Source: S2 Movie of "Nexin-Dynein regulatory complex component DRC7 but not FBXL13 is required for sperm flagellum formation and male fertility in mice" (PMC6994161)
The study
The authors made mice lacking either Fbxl13 or Drc7, two genes strongly expressed in testis. Both encode components of the Nexin-Dynein Regulatory Complex, which links neighbouring doublet microtubules in the axoneme of cilia and flagella. They tested what each gene does in male fertility, sperm formation and cilia.

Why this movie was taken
It is part of the description of sperm from Drc7 homozygous knockout (Drc7-/-) males; a companion movie (S1 Movie) shows sperm from Drc7+/- males as control. Spermatozoa were taken from the cauda epididymis and, according to the methods, dispersed in TYH or non-capacitating medium for about 10 min before observation; which medium was used here is not stated. Single panel, greyscale transmitted light, apparently phase contrast, with no fluorescent marker. The file has 50 frames of 600 by 600 pixels; no clock is printed and the frame interval is not stated. The white bar at lower right is 20 µm.

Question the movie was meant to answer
What do spermatozoa from Drc7-/- males look like, and what movement, if any, do they show?

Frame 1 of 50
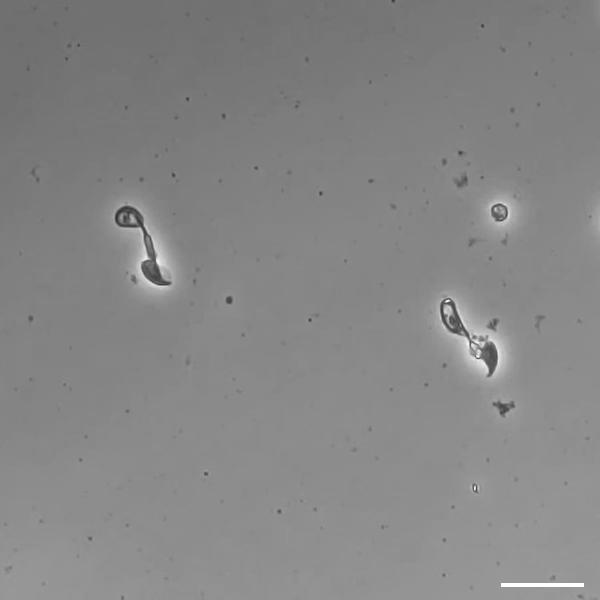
These are two mouse spermatozoa from a Drc7-/- cauda epididymis, where sperm are normally mature and able to swim once released into medium. A normal mouse sperm carries a hooked head on a flagellum of roughly 110 µm, divided into a mitochondria-wrapped midpiece, a principal piece and an end piece. Its 9+2 axoneme bends when dyneins slide neighbouring doublet microtubules past one another; the nexin-dynein regulatory complex, which includes DRC7, links those doublets, helping convert sliding into bending and coordinating the dyneins. The movie asks what is built, and whether it moves, without DRC7.

Both cells have a recognisable hooked head, so at least the gross shaping of the nucleus has proceeded. Neither has a long tail: from head to far end each spans only about 20 µm. One has a short, thickened segment behind the head, perhaps a remnant of midpiece, narrowing to a terminal loop; the other has vesicle-like material at its neck and a thin stalk ending in an elongated loop. The loops could be a stunted axoneme coiled inside membrane or retained cytoplasm, and phase contrast cannot separate these. Tail assembly in the testis probably failed, although later breakage is possible. The small round body nearby may be a cytoplasmic fragment. Motility cannot be judged from one frame.

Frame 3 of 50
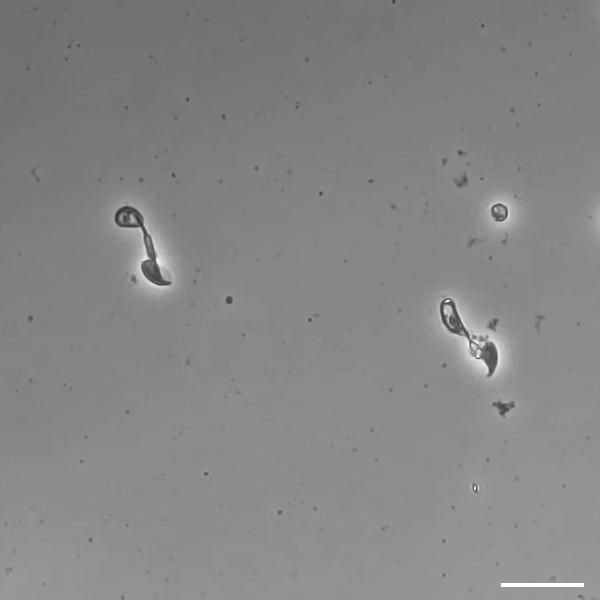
Neither Drc7-/- sperm makes a visible movement over these three frames. Head, neck, stalk and terminal loop keep the same shape and position in both cells, with no bend travelling along either short tail and no rocking of the head. A sperm whose head is stuck to the glass can still beat its tail, so the stillness of the loops says more than the lack of forward progress: if the loops hold axoneme, it is not producing visible bends here.

This is still weak evidence for paralysis, because the frame interval is unknown and three frames might cover only a fraction of a beat. The stillness could reflect dyneins that cannot produce coordinated bending without DRC7, a tail too short or too disorganised to bend, or cells that are dead or out of ATP; the images do not separate these. The unchanged loops do look like stable structures rather than a tail caught in mid-bend.

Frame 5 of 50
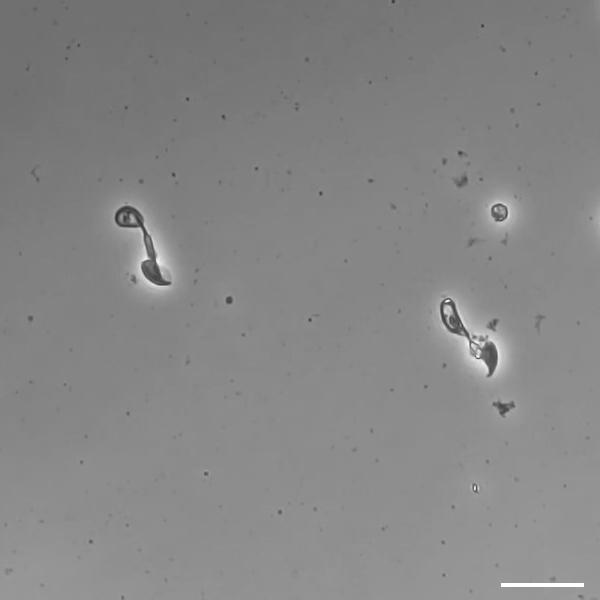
Both Drc7-/- sperm remain motionless through frame 5: the heads do not rock, the stalks do not flex, and the terminal loops neither open nor tighten. The vesicle-like material at the neck of one cell also keeps its arrangement. Neither cell drifts, so both have probably settled on or stuck to the glass. That could hold a head still, but would not by itself stop a working flagellum from bending wherever it was free.

The stable loops continue to fit a fixed, malformed tail better than a full-length flagellum caught mid-beat. With the frame interval unknown, five frames add only modestly to the case for immotility, and they still cannot distinguish failed dynein coordination from an axoneme too short or disordered to bend, or from cell death.

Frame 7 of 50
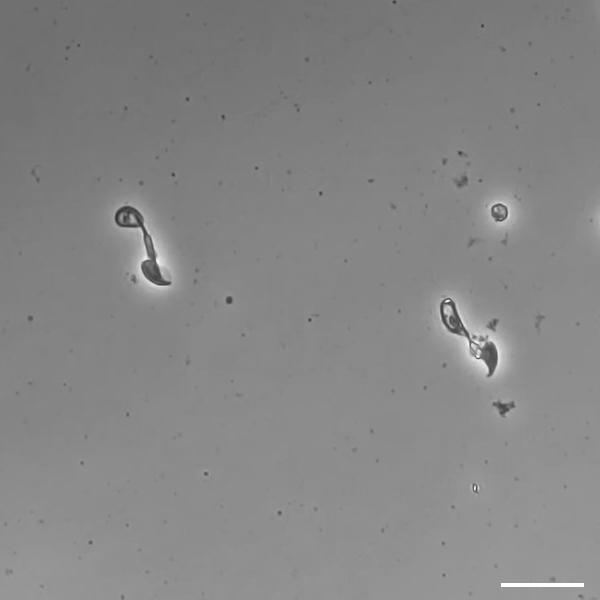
Both Drc7-/- sperm stay still through frame 7: neither head pivots, the short thickened segment and the thin stalk do not bend, and the terminal loops hold their outlines. The medium is not still. Loose specks across the field shift by about 0.2 µm between frames 5 and 7, nearly all the same way, from the loop side of the cells toward the head side, so a slow drift is carrying fluid past them.

A beating flagellum drags fluid with it and would tend to stir particles close by. Loose specks near the first cell move no differently from those far away, the debris clumps keep their places and the small round body shifts by no more than about 0.1 µm. The clumps may be stuck to the glass, so they say little. The tails therefore show no sign of producing force on the medium, though a slow or intermittent beat could still be missed without a known frame interval, and the cause of the stillness remains open.

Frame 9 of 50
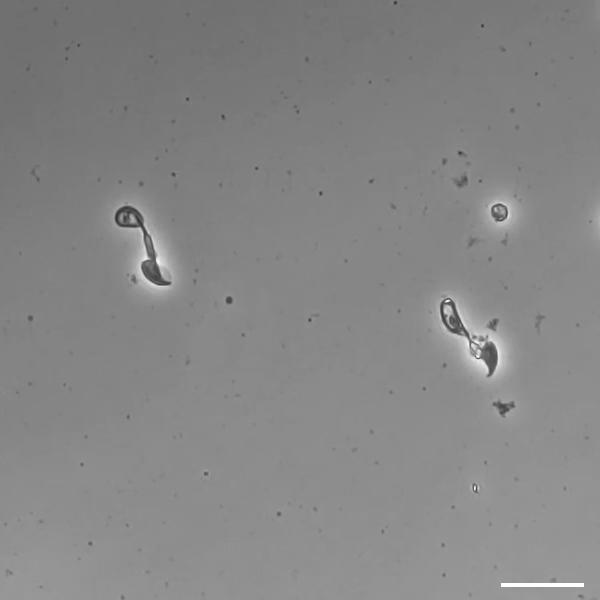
Both Drc7-/- sperm stay immobile through frame 9: the heads do not pivot, the thickened segment and thin stalk do not flex, and both terminal loops keep their shape. The surrounding medium gives a useful comparison. Loose specks shift by about 0.2 µm on average between frames 7 and 9, some by nearly half a micrometre, while neighbouring specks, probably stuck to the glass, stay put. Almost all the loose ones go the same way, so slow drift dominates, with some Brownian scatter added.

Real time is therefore passing between frames, and sub-micrometre displacements can be detected, yet neither tail moves by a comparable amount. This makes a small, steady twitch less likely, though intermittent beating remains possible. Two cells that stay put while fluid passes them are also probably attached to the glass. None of this speaks to cause: failed dynein coordination, a stunted or disordered axoneme, and loss of viability all still fit.

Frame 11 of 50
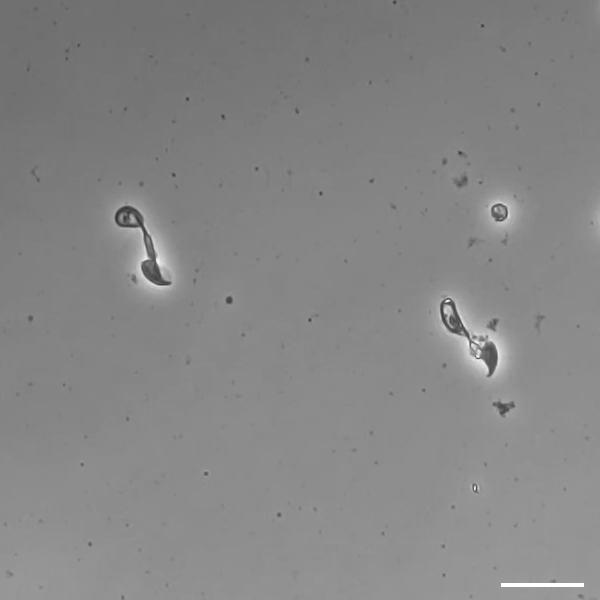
Both Drc7-/- sperm remain immobile through frame 11: no bend forms along either short tail, the terminal loops keep their shape, and the heads do not pivot, even as a few faint specks in the medium continue to shift slightly. This extends the earlier result without changing it.

One detail bears on cell condition. The sperm with the thickened segment carries a pale, rounded bulge in the concavity of its hooked head, and it holds its size over this interval. It could be lifted or swollen membrane, perhaps over the acrosome, or retained cytoplasm; phase contrast cannot tell which, and part of the brightness may be phase halo. If it is swollen membrane, the cell may be damaged, so loss of viability remains an alternative to an axoneme that cannot bend without DRC7.

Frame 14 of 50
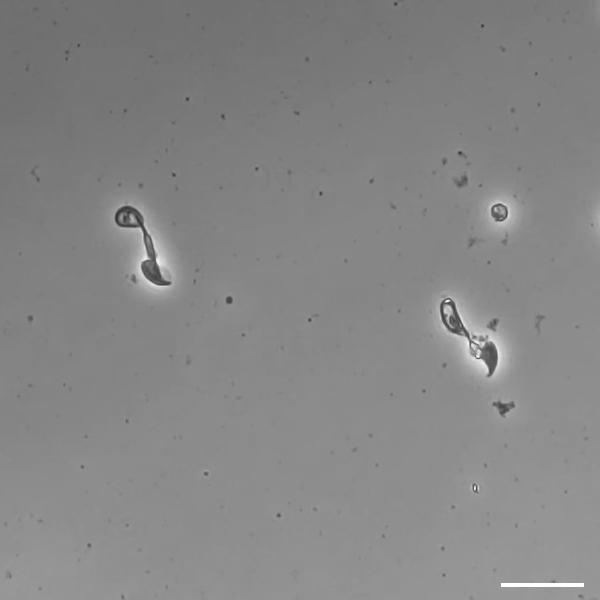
Both Drc7-/- sperm stay immobile through frame 14: the heads, the thickened segment, the thin stalk and the rims of both terminal loops keep their shapes and positions. Loose specks in the medium move by about 0.35 µm, nearly all in the shared drift direction. The one change in a cell is small: beside the rim of the second sperm's loop, in its clear part, a tiny granule shifts by roughly half a micrometre away from the stalk, against the drift outside. It is probably enclosed in the loop, so the clear part is probably fluid enough for a granule to move; nothing about the shift looks like a bend.

The loops show not even a slight passive wobble, although the small round body nearby shifts by about 0.1 µm. The tails may therefore be stiff, or stuck to the glass along much of their length as well as at the head, and adhesion could hide a weak beat. The stillness thus shows no visible motor output, but cannot by itself show that the dyneins are inactive; the absence of a long, free flagellum remains the stronger evidence of a defect.

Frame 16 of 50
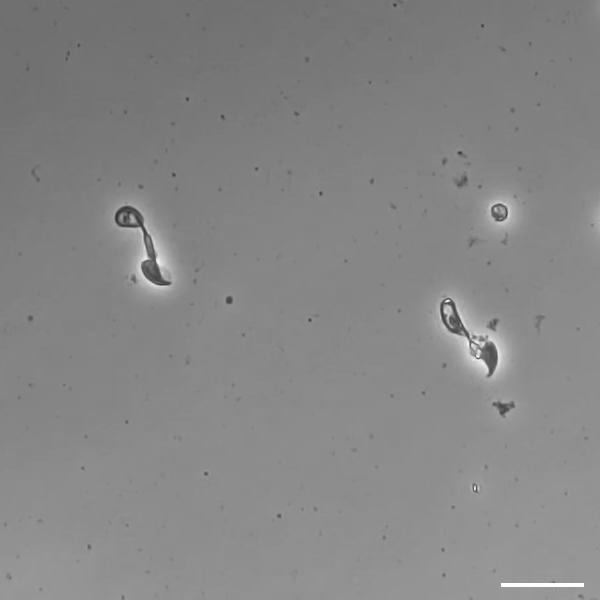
Both Drc7-/- sperm remain immobile through frame 16: neither head pivots, no bend appears along the thickened segment or the thin stalk, and the loops keep their outlines, while loose specks in the medium drift on.

The dense material enclosed in each loop also holds its place. Material floating free in fluid would be expected to jiggle, as the tiny granule in the clear part of the second loop did a few frames ago; that granule has now almost settled. The dense material is therefore probably anchored, such as folded axoneme and its accessory fibres, or packed into stiff residual cytoplasm, perhaps with a more watery pocket beside it in the second cell. This does not show that an axoneme is present, and internal motion below the resolution would be missed. Whatever is enclosed produces no visible sliding or bending, but failed dynein coordination, disordered assembly and loss of viability remain unseparated.

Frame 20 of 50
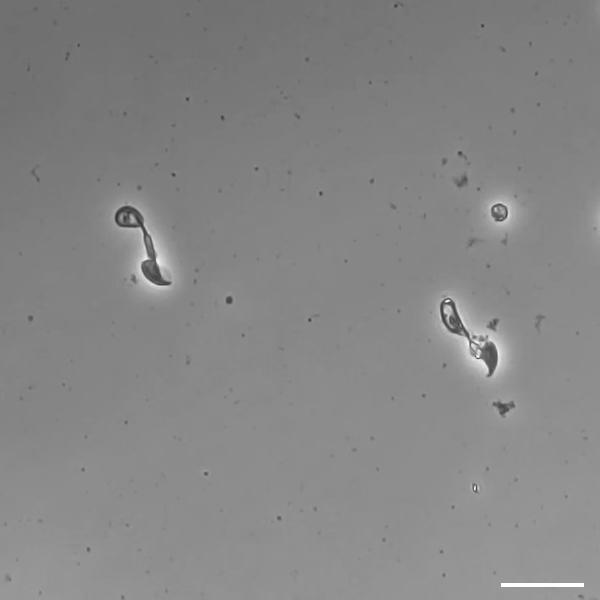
Both Drc7-/- sperm remain motionless through frame 20: the heads do not pivot, no bend enters the thickened segment or the thin stalk, and neither loop nor its dense contents shifts.

The moving specks allow a rough guess at elapsed time, but only from their sideways scatter, because most of the 0.5 µm they travel over these four frames is shared drift. That scatter is about 0.2 µm. If the specks are half a micrometre to a micrometre across and diffuse freely in watery medium, it takes only a few hundredths of a second, or longer near the glass. Twenty frames would then span perhaps 0.1–0.2 s, or several times that if the glass slows the specks. Normal mouse sperm typically beat several times per second, so this would cover a good part of a beat or more, and even a fraction of a beat should have bent a free tail visibly. Speck size is uncertain, and a slow beat or a rare twitch could still be missed. The cause of the stillness remains unresolved.

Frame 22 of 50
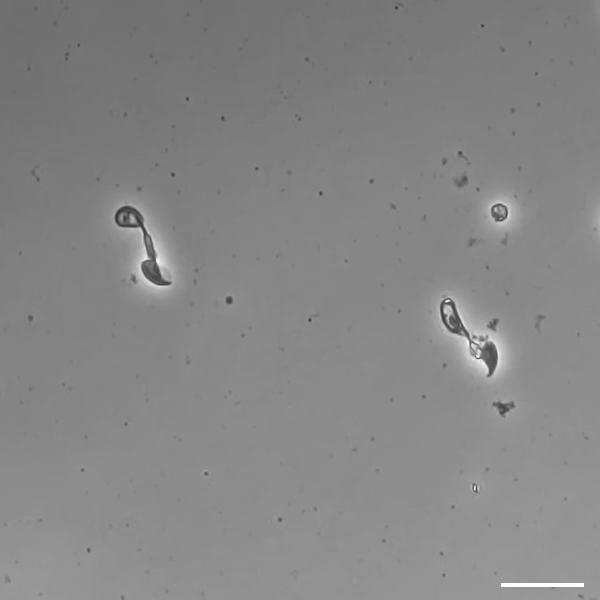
Neither Drc7-/- sperm moves between frames 20 and 22. In the cell with the thickened segment, the head, segment and loop keep the same angles to one another. The other cell keeps its stalk, elongated loop and neck vesicles in place. Only small specks in the medium shift, by a fraction of a micrometre, so there is still no sign of an intermittent twitch.

The pale bulge in the concavity of the first head also keeps its size, so that cell is not abruptly bursting. So short an interval cannot exclude slower swelling or lysis, and a cell that died earlier, or one out of ATP, would look just as stable. A viability stain, or adding ATP to demembranated sperm, could help separate those possibilities from an axoneme unable to bend; these images cannot.

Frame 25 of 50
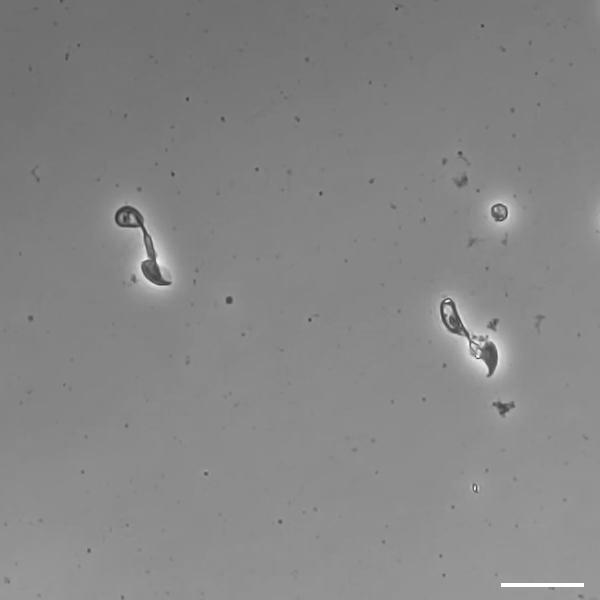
Both Drc7-/- sperm remain immobile through frame 25: neither head pivots, no bend enters the thickened segment or the thin stalk, and both loops stay closed, while a few specks in the medium move by only about 0.3–0.4 µm.

One alternative I have not considered is that a full-length tail has coiled up, as normal mouse sperm tails can do under hypo-osmotic stress. The rounder loop measures roughly 5 by 7 µm, so one turn would take up about 18 µm. Hiding most of a normal flagellum of about 110 µm would need around five turns, and the loop's simple rim and partly clear interior do not obviously show that many. A short or incomplete tail therefore still fits better, although tightly bundled turns could look like one strand. Electron microscopy of cross-sections could count axoneme profiles; this movie cannot.

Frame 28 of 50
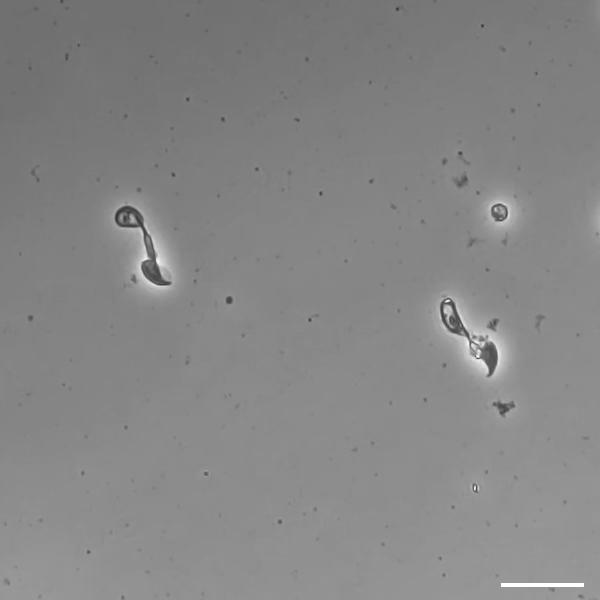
Both Drc7-/- sperm remain immobile through frame 28: head, neck, stalk and loop keep their arrangement in each cell. Loose specks within about 25 µm of the second sperm move by up to about 0.7 µm, and the specks across the field share one drift direction, with a median shift of about 0.4 µm. Nothing suggests a local current of the kind a beating tail would drive, although slow flow past the cell could mask a very weak one.

The neck of that cell may also record incomplete maturation. Normally, spermatids shed most of their cytoplasm at release, and the remaining droplet moves from the neck along the midpiece in the epididymis before it is lost. The vesicle-like material still at this neck could be a retained droplet or cytoplasm left by faulty tail assembly, though membrane damage could look similar. Its unchanged form tells us nothing about when it arose, and the cause of immotility remains unresolved.

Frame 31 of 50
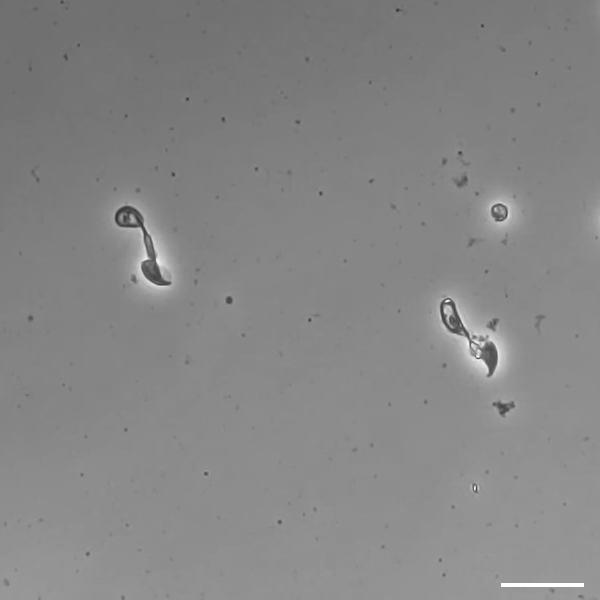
Both Drc7-/- sperm remain immobile through frame 31: neither the thickened segment nor the thin stalk bends, and heads and loops hold their positions while some specks shift by up to about 0.5 µm.

Work in Chlamydomonas puts this form in context. There, many nexin-dynein regulatory complex mutants still build long flagella that beat, but with an altered waveform and slower swimming. Losing dynein regulation alone would therefore predict a long, poorly beating tail, whereas these cells have a hooked head and only a short, looped tail. DRC7 may thus also be needed, directly or indirectly, to build or stabilise the mouse sperm axoneme, whose accessory structures are assembled in a spermatid rather than an alga. Two cells cannot establish this, and breakage or coiling is not fully excluded; measuring tails in testicular spermatids could show when the defect arises.

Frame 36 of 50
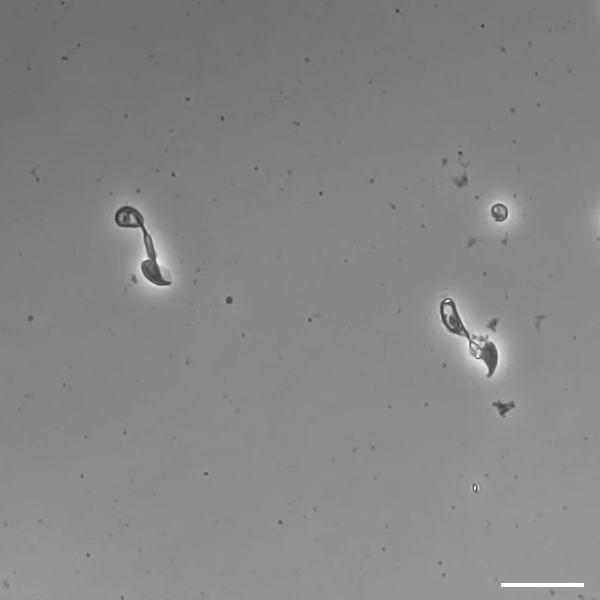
Both Drc7-/- sperm stay immobile in every frame from 31 to 36, so no brief twitch occurs and reverses at the sampled times: heads, stalks and loops hold their angles. In the medium, loose specks drift on by about half a micrometre; far from the cells, one drifts past another that is probably stuck to the glass, and the touching pair briefly looks like a turning rod.

The proportions suggest which part of sperm formation is most affected. Both hooked heads are about 8–9 µm long, close to the usual mouse size, but the thickened segment behind one head is only about 7 µm, against roughly 20 µm for a normal midpiece. If it is midpiece, mitochondria probably wrapped only a short stretch of tail, or part of the sheath lies in the loop. Overall head elongation was thus relatively spared while tail construction was not, although subtler head defects cannot be excluded, and the cause of immobility is still open.

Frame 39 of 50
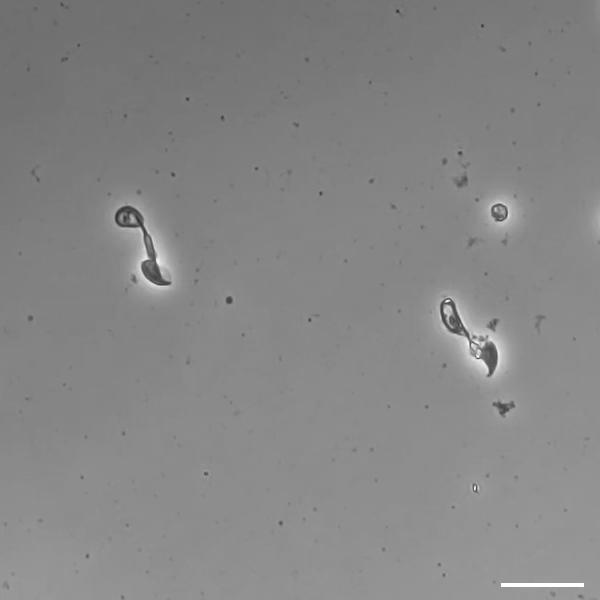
Both Drc7-/- sperm remain immobile in every frame from 36 to 39: neither head rocks, no bend enters the thickened segment or the thin stalk, and the loops and their dense contents hold still, while a few specks in the medium shift by up to about half a micrometre.

The junction behind the head adds one point about assembly. In the first cell the thickened segment still meets the base of the head, so head and tail remnant have stayed coupled through epididymal transit and dispersal. The coupling apparatus, built around the centriole from which the axoneme grows, is therefore probably present there, and the more obvious fault lies further along the tail. In the second cell, vesicles obscure the junction, and membrane alone might be holding the stalk. Phase contrast cannot show whether either centriole is normal, and the cause of immobility remains open.

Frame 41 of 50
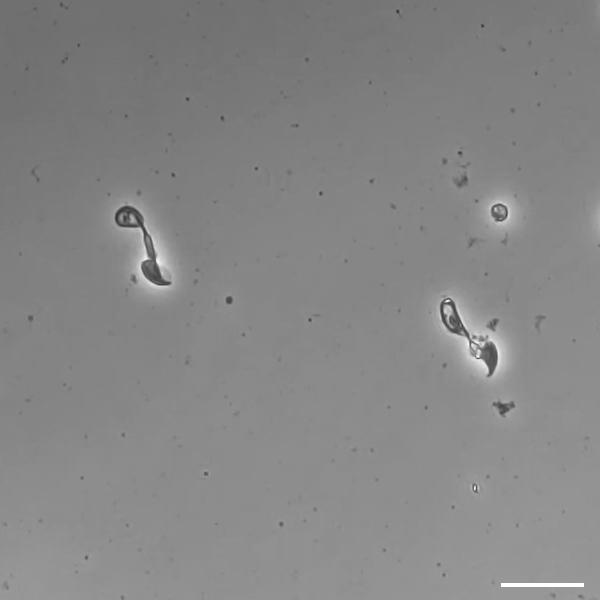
Both Drc7-/- sperm remain immobile from frame 39 to 41: heads, thickened segment, thin stalk and loops keep their positions, while a few specks in the medium shift by up to about half a micrometre.

Finding such cells in the cauda does not imply that they ever swam. Sperm are carried out of the testis and along the epididymis mainly by fluid flow and contraction of the duct wall, so cells with stunted, inactive tails can still arrive there. Motility matters later, for passing the uterotubal junction and penetrating the egg's zona pellucida. Cells like these would therefore probably fail to fertilise naturally, although injecting their heads into eggs could test whether the nuclei are competent. Only two sperm lie in this field, but without the dilution and a count that says nothing about how many sperm the male produces.

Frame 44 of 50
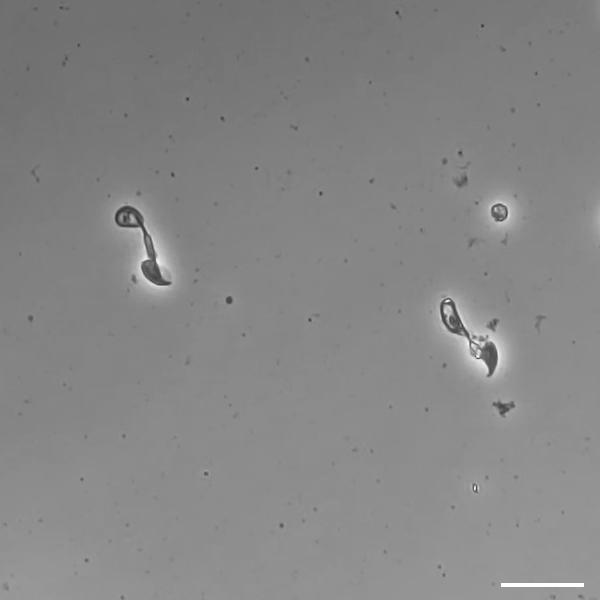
Both Drc7-/- sperm remain immobile in every frame from 41 to 44: neither head rocks, no bend enters the thickened segment or the thin stalk, and both loops keep their shape. Loose specks in the medium drift by another 0.3 µm or so in their shared direction, so fluid still passes the cells without moving any part of either tail.

The two tails also differ from each other. One has a thickened segment and a rounded loop, the other a thin stalk, neck vesicles and a longer loop with its dense material toward the stalk end. If both arose during spermatid development, loss of DRC7 probably leaves the tail unstable or disorganised rather than stopping its growth at one fixed step. Two cells are too few to establish that, and different degrees of later damage could also explain the difference.

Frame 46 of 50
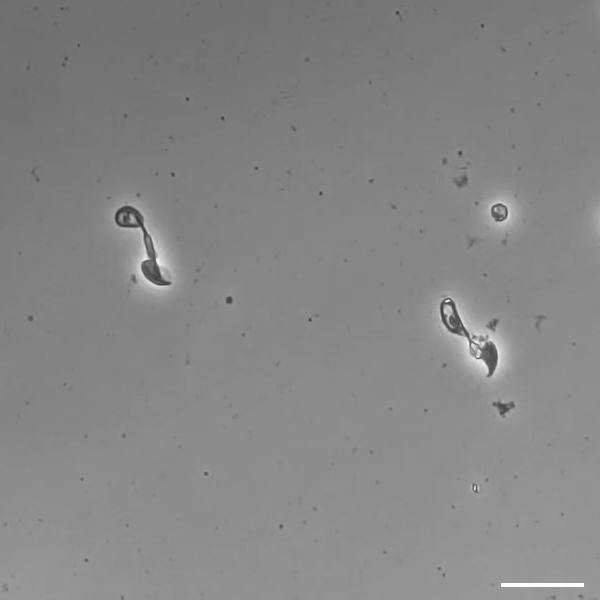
Both Drc7-/- sperm remain immobile through frame 46: neither head rocks, no bend enters the thickened segment or the thin stalk, and the loops and neck vesicles keep their form, while a few specks in the medium shift by about 0.3 µm.

The remaining question of breakage or handling damage is best judged against Drc7+/- sperm. In the companion control movie, at the same magnification, many sperm have long tails that beat vigorously and carry the cells across the field. If both samples were dispersed in the same way, preparation alone is unlikely to explain these cells, and the defect tracks with loss of DRC7. Even so, a weakly built tail could have broken during epididymal transit or dispersal, so the comparison does not separate failed assembly from fragility. These frames establish only that two cells are malformed and show no visible movement.

